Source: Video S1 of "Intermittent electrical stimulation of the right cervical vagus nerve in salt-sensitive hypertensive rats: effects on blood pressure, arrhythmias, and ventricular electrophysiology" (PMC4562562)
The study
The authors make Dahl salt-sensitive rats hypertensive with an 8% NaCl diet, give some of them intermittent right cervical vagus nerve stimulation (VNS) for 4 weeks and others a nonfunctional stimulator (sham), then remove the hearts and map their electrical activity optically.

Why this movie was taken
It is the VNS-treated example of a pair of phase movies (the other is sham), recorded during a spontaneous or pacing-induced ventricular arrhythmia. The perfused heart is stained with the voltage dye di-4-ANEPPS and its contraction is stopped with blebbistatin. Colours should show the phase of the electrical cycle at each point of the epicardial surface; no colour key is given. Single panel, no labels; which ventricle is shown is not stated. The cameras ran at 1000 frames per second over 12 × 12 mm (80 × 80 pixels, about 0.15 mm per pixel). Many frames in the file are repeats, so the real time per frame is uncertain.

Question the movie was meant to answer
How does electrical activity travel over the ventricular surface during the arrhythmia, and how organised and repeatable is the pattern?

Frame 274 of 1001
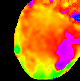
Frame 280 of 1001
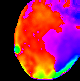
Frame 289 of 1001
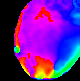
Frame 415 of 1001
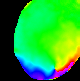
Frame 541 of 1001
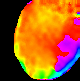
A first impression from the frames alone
The outer strip's lead builds over successive cycles, then collapses: grouped, Wenckebach-like behaviour instead of random dropout. Seen: the contact-sheet frames about 86 apart catch the middle at nearly the same stage. At that stage the strip is not usefully ahead at 257, is a short patch slightly ahead at 343, a longer band further ahead at 429, and a full band about half a cycle ahead at 514. It is back near the inner flank's phase, slightly behind, at 600. The build-up repeats with a short patch at 686 and a full band at 771, followed by another collapse at 857. The sequences last about four and three cycles. The notes record each dropout separately and call them intermittent; they do not report a progression. Established: periodic dropped responses and phase walk-through arise when a marginal pathway is driven near its recovery limit, or when two weakly coupled oscillators have different natural rates. Inference: the strip may be entrained n:(n-1) by the main circuit, which fits its overall count of about 9 cycles to the middle's 11. Only two full groups are visible, phase amounts are estimated without a colour key, and weak rim signal could contribute.

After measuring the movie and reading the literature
Edge strip seems to skip beats; probably artefact
In one rat heart, a thin strip at the edge of the picture seems to start each cycle earlier for three beats and then skip the fourth, but a weak ordinary signal riding on a slow baseline swing of about three per second gives the same pattern of skips, so this is probably a display artefact and not beats that failed to conduct.

The middle of this heart cycles regularly, about every 89 frames. The first reader saw a strip beside the apex gain a lead over several cycles and lose it. In the displayed phase this is there: at the red/magenta wrap the strip leads by more on each successive beat, then misses one (+7, -26, -35, none; -17, -31, -44, none; +1, -44, -54, none). That is 3 misses in 12 beats, in one strip of one heart, with the last miss partly cut off by the end of the movie. The groups are three plus one, not four and three.

The voltage that would settle the cause is not in the file. The tests that could be run speak against Wenckebach conduction. The delay shortens, whether measured to the flank or as a lag behind the apex at the same phase level; in Wenckebach conduction it lengthens. At the cyan level 8 of 9 captured beats stay 6-12 frames ahead of the flank, so the response as a whole does not walk away. Moving inward, the four-beat swing does not stop at a border: it shrinks smoothly and at 5-7 pixels from the edge it continues with no missed beats.

The strip also carries a slow 2.9 Hz component, largest at the edge and almost absent from the other rim sectors and the interior. A flank-locked signal plus one slow sinusoid reproduces all 12 responses and misses, the advancing wrap, and a cyan level that moves little. The fit is rough: leads are too small, settings were picked afterwards from 560 combinations, and the slow peak may be partly a result of the lost turns. Still, no failed conduction is needed. Edge motion or perfusion could give such a swing, but its source is untested, and its period of almost exactly four tachycardia cycles leaves room for a real local four-beat change.

I first favoured an apical wave and a flank wave mixed at a line of block. A phase line and singularity are there, but mixing the two waves failed with fixed and with beat-varying weights, and the wave entered from the apexward end in only 4 of 8 beats. Unstructured noise rarely gives four-beat spacing (24 of 1,657) and never gave the full pattern, but that test had no slow baseline.

The paper does not report the pattern; its frequency search began at 5 Hz and would have missed the slow component. The nearest work, phase defect lines in rabbit VT, has no such grouping in what I read. The sham movie, in VF, is a weak test. Verdict: grouping seen in the phase display, probably artefact, Wenckebach not supported.

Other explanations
(a) Two waves meeting at a line of block, the apical one failing every fourth cycle (about 20%). For: sharp phase line, same-sign singularity near its apical end in 74% of frames; two-step phase advance. Against: compared at the same phase level, the strip follows the apex wrap by 26, 16; 32, 21, 12; 59, 13, 6 frames, so it does not coincide with it (my earlier match compared different levels); apexward end earlier in 4 of 8 testable beats, reversed in 1, within about 3 frames in 3; mixing apex and flank failed with fixed weights (7 of 7) and with beat-varying weights (12 of 12).
(b) Real four-beat change of local action potential shape or amplitude (about 8%). For: 4.0-cycle period; late phases also advance. Against: nothing similar at inner flank or apex.
(c) True 4:3 Wenckebach conduction (about 4%). For: 3 of 12 missed, evenly spaced; lag behind the apex could be an input delay. Against: that lag shortens, whereas Wenckebach delay lengthens (established); cyan locked; inner depths follow the swing without misses.
(d) Weakly coupled faster source, or parasystole (about 3%). For: wrap intervals 69-79 frames. Against: cyan locked, one interval 39.
(e) Random dropout from unstructured noise (about 5%). For: slips rise towards the rim in both movies. Against: of 1,657 three-miss noise traces 24 were four-spaced, none with monotone leads; that simulation had no slow periodic term, so it does not count against the best explanation.
(f) Repeated or spliced frames: flank and apex keep regular cycles through the misses.

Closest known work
PMC8494009 (opened in passages; Tolkacheva an author, 1000 fps, 80 x 80): rabbit VT, phase singularities lie on phase defect lines at conduction block. Same: persistent phase jump with singularity near its end. Differs: no four-beat grouping in passages read.
PMC4935945 (opened in passages): simulated spiral with 2:1 'Wenckebach' block at a heterogeneity. Differs: simulation, 2:1, block spreads; our strip advances and stays locked at cyan.
PMC4400155 (opened in passages): optical upstroke mixes depth and lateral-scatter parts.
PMC6215772 (opened in passages): review of phase and DF methods, with limits.
PMC13705599, PMC9275727 (abstracts only): phase is ill-defined at defects.
Left as new: only the particular 3+1 pattern in this movie; no new mechanism. No search was made for slow baseline effects on Hilbert phase, and classic VF-domain papers are thinly covered.

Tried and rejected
Two-wave mixing, my first choice: fixed weights and 12 beat-varying variants all failed. Apex coincidence of the first step: withdrawn after same-level comparison. One clean activation-time shift: rejected by level dependence. Global four-beat rhythm: inner intervals 87-92, no pattern. Same misses elsewhere: left rim missed beats 2-5 and 11, lower-left 7-9 and 11; one cluster of 53 px with equally spaced misses, all monotone within 3 frames. Net counts of S1 and S3 depend on unwrapping at low-coherence moments. Amplitude cannot be measured.

